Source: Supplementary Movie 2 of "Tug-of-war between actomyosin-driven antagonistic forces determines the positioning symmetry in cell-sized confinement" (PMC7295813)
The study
The authors enclose actin-intact cytoplasmic extract of Xenopus laevis eggs in water-in-oil droplets lined by a single layer of phospholipid, as a cell-free model of a cell-sized space, and ask how actin and myosin position a nucleus-like body inside it. There are no living cells or nuclei in this model.

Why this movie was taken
It is part of the basic description of actin behaviour in unperturbed droplets, here followed for a long time. It shows one droplet of metaphase extract, flattened between two PDMS-coated glasses (chamber height 60 µm), at about 20 °C, with nocodazole to prevent microtubule assembly. Yellow is TMR-LifeAct, which binds actin filaments but not monomers. The paper calls the spherical body of gathered cytoplasmic material, including organelles, the "cluster". Single panel, confocal microscope; the printed clock runs from 0 to 94 min. What event 0 min marks and the frame interval are not stated for this movie. Scale bar 50 µm.

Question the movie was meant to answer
How is filamentous actin distributed and how does it move inside a droplet, and does this behaviour change over a long recording?

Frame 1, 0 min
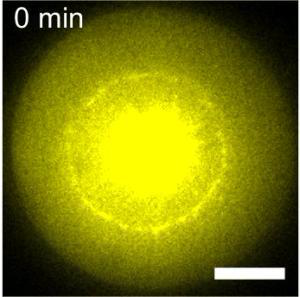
The droplet is a cell-sized bag of egg cytoplasm, about 200 µm across, in which actin, its nucleators and disassembly factors, and myosin II should still work without a nucleus or membrane-bound cortex. Nocodazole removes microtubules, so directed transport should fall mainly to actomyosin. In such extracts, filaments polymerise into a network, myosin pulls it together, and disassembly returns monomers for the next round; contraction can sweep organelles inward and hold them as a cluster. The long recording asks whether that turnover stays steady, repeats or runs down as ATP and other components are used up.

At 0 min the system is already organised. LifeAct is brightest over the cluster, about 65 µm wide and near the droplet centre, so filaments have gathered with the organelles there; the signal is saturated, hiding its internal structure. A thin, broken ring of denser filaments encircles the cluster, roughly midway between centre and boundary, and the zone inside it carries more F-actin than the zone outside. No dense actin layer lines the droplet edge. The ring is probably a contracting actomyosin front closing on the cluster, but one frame cannot show direction; a static shell or a front moving outward remains possible.

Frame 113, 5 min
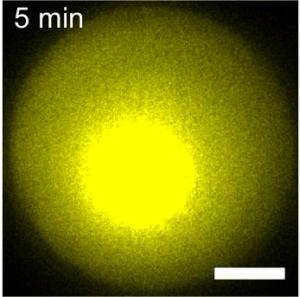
The actin network closes inward on the cluster, which settles the open point at 0 min: the ring was a contracting front. It travels from about 56 µm to the cluster's edge within roughly 12 s, at more than 1 µm/s. New rings then appear near 1, 2, 3, 4 and 5 min and each merges with the cluster, so the system repeats this contraction about once a minute. Myosin II probably gathers cross-linked filaments as a front advances, while disassembly returns subunits to the surrounding cytoplasm; neither is labelled here.

Between rings LifeAct falls smoothly from cluster to boundary, so the outer droplet keeps filaments while the next front assembles. From 3 min the rings are patchier, and at 4 min filaments show first on the side nearest the boundary.

The cluster also leaves the centre, shifting some 7 µm as the first ring closes, drifting slowly sideways, then moving about 7 µm toward the nearest boundary in the half minute after 5 min. Uneven pulling is a plausible cause, though no filament link to the boundary is visible. Its saturated area widens with each ring and shrinks again, so the wider cluster at 5 min need not hold more F-actin.

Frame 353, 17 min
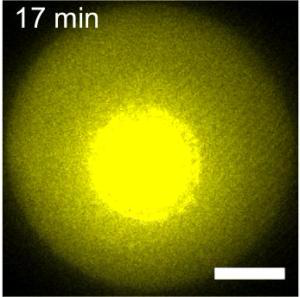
Actin keeps contracting in regular rounds: about eleven fronts reach the cluster between 5 and 17 min, one every 64 s or so. In each round patchy filaments typically appear first on the side nearest the droplet boundary, some 50 µm from the cluster's centre. A broken ring forms around the rest of the cluster 12 to 24 s later, and a ragged rim then joins its edge. The front slows as it nears the cluster, where rims take tens of seconds to merge, perhaps because network is compressed against the packed organelles. Disassembly probably frees subunits to rebuild the outer network until myosin can pull it in again.

The near-side arcs fit a simple geometry: the off-centre cluster leaves less cytoplasm on that side, so network there probably meets it sooner. The cluster moves slightly farther out, to about 22 µm off-centre at 7 min, stays near there until 13 min, then drifts back about 8 µm, leaving it still off-centre. Inward-moving networks could push or drag it there. Its apparent width rises and falls as rings merge.

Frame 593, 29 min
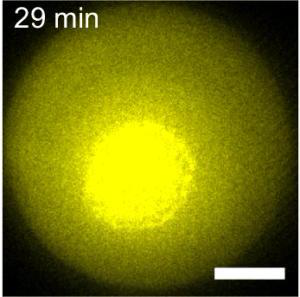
Actin keeps cycling without clear signs of running down: about eleven more fronts close between 17 and 29 min, still one every 66 s or so. Each passes through the same stages, with patches or arcs 45 to 55 µm from the cluster's centre, a broken ring around it, then a ragged rim that merges. Between fronts only the smooth outward gradient of LifeAct is left, so rebuilding the outer network takes up part of each cycle. An oblique filament streak with a bright patch stands off one flank at 27 min and closes with the rest of the ring, so parts of the network are denser than others.

The cluster drifts about 7 to 8 µm away from the droplet centre, mostly after 25 min, so the earlier return was not lasting centring. Repeated contraction therefore holds the cluster together without fixing its position here. Slightly unequal pulling or network flow around it probably causes the wandering; the patchy fronts are compatible with this but do not prove it.

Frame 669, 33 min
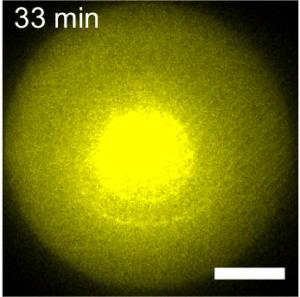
Actin is still contracting about once a minute, and the system now moves the cluster back toward the droplet centre by about 7 to 8 µm, undoing the previous drift. A front 45 to 48 µm from the cluster's centre early in the 30th minute gives way to a rim near 38 µm roughly half a minute later, so this last stretch is much slower than the first ring's approach. The next rings start near 31, 32 and 33 min, so rebuilding of the outer network still keeps pace with contraction.

The detached arcs appear first and clearest on the side nearest the droplet boundary; the rest of the ring shows about 12 to 24 s later. On average the cluster moves away from that side, but it now also rocks by some 6 to 7 µm within each round, moving outward as the far-side part of the ring closes and inward again before the next. Network arriving from each side in turn probably pushes or drags it, although pulling from the opposite side would look similar. The cluster's apparent width, about 82 µm with a rim and 72 µm without, pulses as fronts merge, supporting the view that its widening is transient.

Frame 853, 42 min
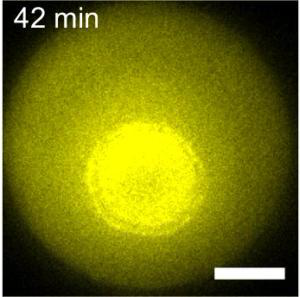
Actin fronts keep forming and closing on the cluster, about eight of them between 33 and 42 min at 65 s intervals. Turnover and contraction therefore persist at the same pace. Arcs on the near-boundary side still lead, as at 33 and 37 min, and a rim then joins the cluster.

The cluster first continues inward to about 8 µm off-centre at 35 to 38 min, then moves some 12 µm toward the nearest boundary from 39 to 42 min, ending roughly 20 µm off-centre. It also rocks about 7 µm in each round, and both of its opposite edges move together, so the whole body moves rather than just gaining a rim. Each outward stroke comes as the front on the larger, far side closes. Network from that side may push or drag the cluster out more than the near side returns it; pulling through a transient link to the boundary is also possible, but no link is resolved.

LifeAct also falls below saturation inside the cluster, first on the near-boundary side and then near its middle, leaving a brighter periphery. F-actin may be loosening or redistributing around packed organelles. Bleaching alone would not easily explain the uneven dimming, but movement in depth could.

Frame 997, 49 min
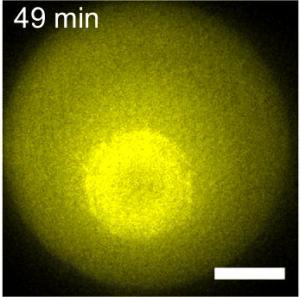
Actin still contracts in rounds around the cluster, about six between 42 and 49 min, one every 69 s, but F-actin is less dense inside it. Detached arcs or broken rings stand clear of the cluster near 43, 44, 47 and 48 min, each merging within about half a minute, so the outer stage of the cycle is intact.

The cluster moves about 7 µm farther off-centre by 45 min, slides some 7 µm sideways by 46 to 47 min, then holds roughly 28 µm from the droplet centre before starting to return after 48 min. Around this path it rocks about 7 to 8 µm in every round, outward as the far-side front closes and back before the next. Forces averaged over a cycle may nearly balance there, or the near boundary may limit further movement.

The LifeAct dip in its middle persists and moves with the cluster, while the saturated crescent facing the droplet centre shrinks slightly, so this is more than a brief fluctuation. F-actin is probably thinning among packed organelles while incoming network keeps supplying the periphery; bleaching, depth or poor probe access to the core could contribute.

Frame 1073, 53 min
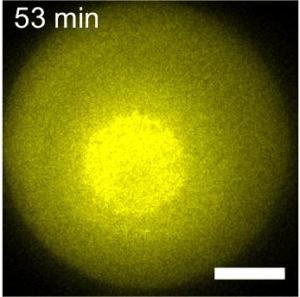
The actin network is still contracting in rounds, about every 70 s, and averaged over these rounds the cluster returns about 7 µm toward the droplet centre, ending roughly 20 µm off-centre. Broken rings form near 50, 51 and 52 min and merge in turn. Each round also rocks the cluster by some 7 µm, which makes the return look uneven and, at its inmost point, larger.

At 50 min filament patches lie some 55 µm from the cluster's centre on the side facing the droplet centre, while an arc lies only about 42 µm away on the near-boundary side. Network therefore probably meets the cluster there first and helps move it inward, though stronger pull from the larger cytoplasm opposite remains possible.

LifeAct partly refills the cluster's dim middle by 53 min, so the earlier reading of lasting F-actin thinning was too strong, and irreversible bleaching cannot explain the dip alone. F-actin is probably redistributing as the cluster moves; a change in its depth could look similar.

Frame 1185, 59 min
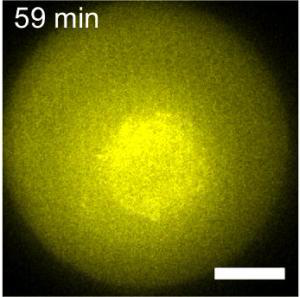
Actin fronts are still rebuilding and closing nearly an hour in, about five between 53 and 59 min, one every 69 s or so. The cluster drifts steadily sideways, about 14 µm, moving partly around the droplet centre. It ends still some 15 µm off-centre, so this is only slight centring. A ragged rim surrounds the cluster at 55 min, another joins it at 56 min, and between closures, as early in the 58th minute, it is compact and smooth-edged.

Filament patches appear on both the leading and trailing sides of the moving cluster, so they do not tell a pull from ahead from a push behind; network flow could carry it too. The rocking toward and away from the near boundary continues in each round. At 59 min the cluster has an angular edge with short projections, probably a front joining it unevenly.

LifeAct is again dimmer across the half of the cluster facing the nearest boundary, so the refilling at 53 min was partial or temporary; F-actin inside it probably fluctuates, though a depth change remains possible.

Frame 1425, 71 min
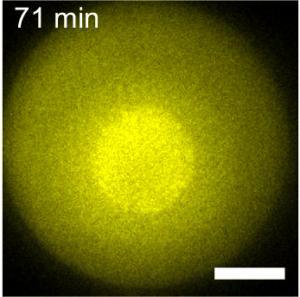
Actin still reaches the cluster in rounds beyond 70 min, about ten fronts since 59 min, one every 70 s. The full cycle persists: broken rings stand clear of the cluster near 62 and 64 min before closing as thin rims. The fronts are fainter, however, standing out from their surroundings less than half as strongly as in the first minutes. Because this is contrast against the local signal, uniform bleaching would not easily explain it; each front may gather fewer filaments as ATP or other components run low, or stray light may hide them. The pace has hardly changed, so contraction is not stopping.

The cluster's average position changes little, a few micrometres farther sideways by 62 min, back by 65 min and then about 8 µm the other way, ending roughly 16 µm off-centre. It still rocks about 7 µm in each round, so forces on it are large but nearly cancel over a cycle, without true centring.

LifeAct stays lower in the half facing the nearest boundary, so F-actin inside the cluster probably remains uneven, though depth could contribute.

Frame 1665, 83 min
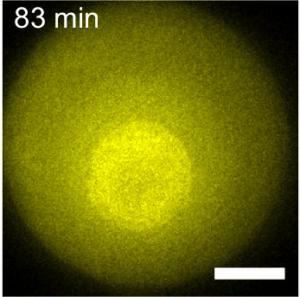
Actin is still contracting in rounds past 80 min, but slightly more slowly: about ten fronts close between 71 and 83 min, one every 74 to 75 s compared with about 64 s early on. At 77 min a broken ring stands clear around most of the cluster, then joins it as a rim within about half a minute. Rims widen the cluster to about 77 to 80 µm, and between them it is compact, near 70 µm. Fronts remain fainter than in the first half hour. Assembly of the outer network or its contraction may therefore be weakening, but neither has stopped.

The cluster's average position creeps only about 4 µm outward, ending some 20 µm off-centre. Its large in-and-out swings, about 7 µm each, belong to the cycle: it moves quickly toward the nearest boundary as the far-side front closes and returns before the next front. Alternating pushes or pulls from network on the two sides probably drive this; no link to the boundary is visible.

LifeAct dims again in the cluster's middle, clearest at 83 min, leaving a brighter periphery. Incoming network probably coats the packed organelles more than it fills their core, with bleaching or a depth change possible contributors.

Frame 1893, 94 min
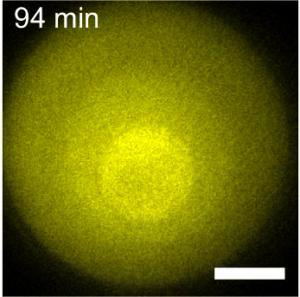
Actin is still cycling at the end of the recording, more slowly and faintly: about eight fronts close between 83 and 94 min, one every 80 s or so. Thin broken rims with small bright patches stand around the cluster at 86, 88, 92 and 93 min and merge with it, leaving it near 67 to 70 µm wide. Contraction and rebuilding therefore continue beyond 90 min with a longer cycle. Weaker fronts may reflect less actin gathered per round, though scattered light or bleached probe could lower their contrast.

The cluster slides about 9 µm sideways between 83 and 86 min and moves out to about 28 µm off-centre by 88 to 90 min, then begins to return, averaging some 24 µm off-centre at the end. It also rocks about 7 µm with each front, and the last view catches it near the inward end of a swing. Unequal pushing, pulling or flow probably still moves it, without lasting centring in this droplet.

LifeAct stays lower in the cluster's middle and brighter toward the droplet centre, where more network may arrive; depth or bleaching could contribute.

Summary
The droplet behaves as a self-renewing contractile cytoplasm. Actin filaments form a network around the organelle cluster. Myosin II probably pulls this inward, and disassembly frees subunits to rebuild it; neither process is labelled here, but in other droplets of the study a high dose of Y-27632, which lowers myosin activity, slows gathering, and phalloidin, which blocks disassembly, ends the waves. The first ring crosses from about 56 µm to the cluster in roughly 12 s. Some 80 fronts follow without a lasting gap, about every 60 s at first, 64 to 66 s until 42 min, 70 s at 59 to 71 min and 80 s after 83 min. Arcs usually appear first on the side nearest the boundary, then a broken ring, then a rim that merges slowly. With each merger the cluster's apparent width pulses by about 10 µm. The cluster leaves the centre and wanders without settling: about 8 µm off-centre at 36 min, 28 µm at 46 and 89 min, 24 µm at 94 min. From about 30 min it also rocks some 7 µm with every front. From about 42 min LifeAct falls in its middle, partly refills at 53 min, then dims again, leaving a brighter periphery.

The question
Answered for distribution and persistence. F-actin is densest at the cluster, decreases outward through the cytoplasm, and shows no dense layer at the droplet edge (0, 29 and 94 min). It moves inward as periodic broken fronts throughout (for example 0 to 5, 30 to 32, 47 and 92 min). This behaviour does not stop; a review by the same group reports such waves lasting more than two hours (PMC13639344). What changes is pace and strength: the period lengthens by about a third, and front contrast against the surroundings falls to less than half. Whether late fronts also travel more slowly was not measured, and the cause of the lengthening is unknown.

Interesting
First, the cluster rocks once per front, moving toward the nearest boundary as the far-side front closes and back before the next. Network arriving at different times from the two unequal sides may push or drag it. The motion is clear, the force is not. The review proposes that waves centre the cluster while actomyosin bridges pull it outward (PMC13639344); a related study finds friction between contracting network and fluid centring and transient boundary attachments decentring (PMC7173961). No bridge is seen here. Laser cutting on one side during a chosen phase could test push against pull.

Second, the cluster's middle loses LifeAct by at least a fifth while the far cytoplasm stays within about 5%, so uniform bleaching is an unlikely sole cause. A side view of another droplet in this study shows a bright F-actin collar around a dim core open toward one face of the chamber, so the cluster shifting in depth could expose its core. Unsaturated z-stacks with an organelle dye and photobleaching recovery could separate depth, turnover and probe exclusion.

Third, the network breaks into fronts rather than flowing smoothly. The review suggests actin assembles beneath the membrane and myosin then accumulates to launch each wave at the boundary; here fronts become visible only about 60 µm from the cluster's centre, so their origin is not seen. The slower late cycle might mean slower assembly or less ATP, a guess. Adding an energy-regenerating mix late, or varying nucleator activity while measuring the period, would test it.

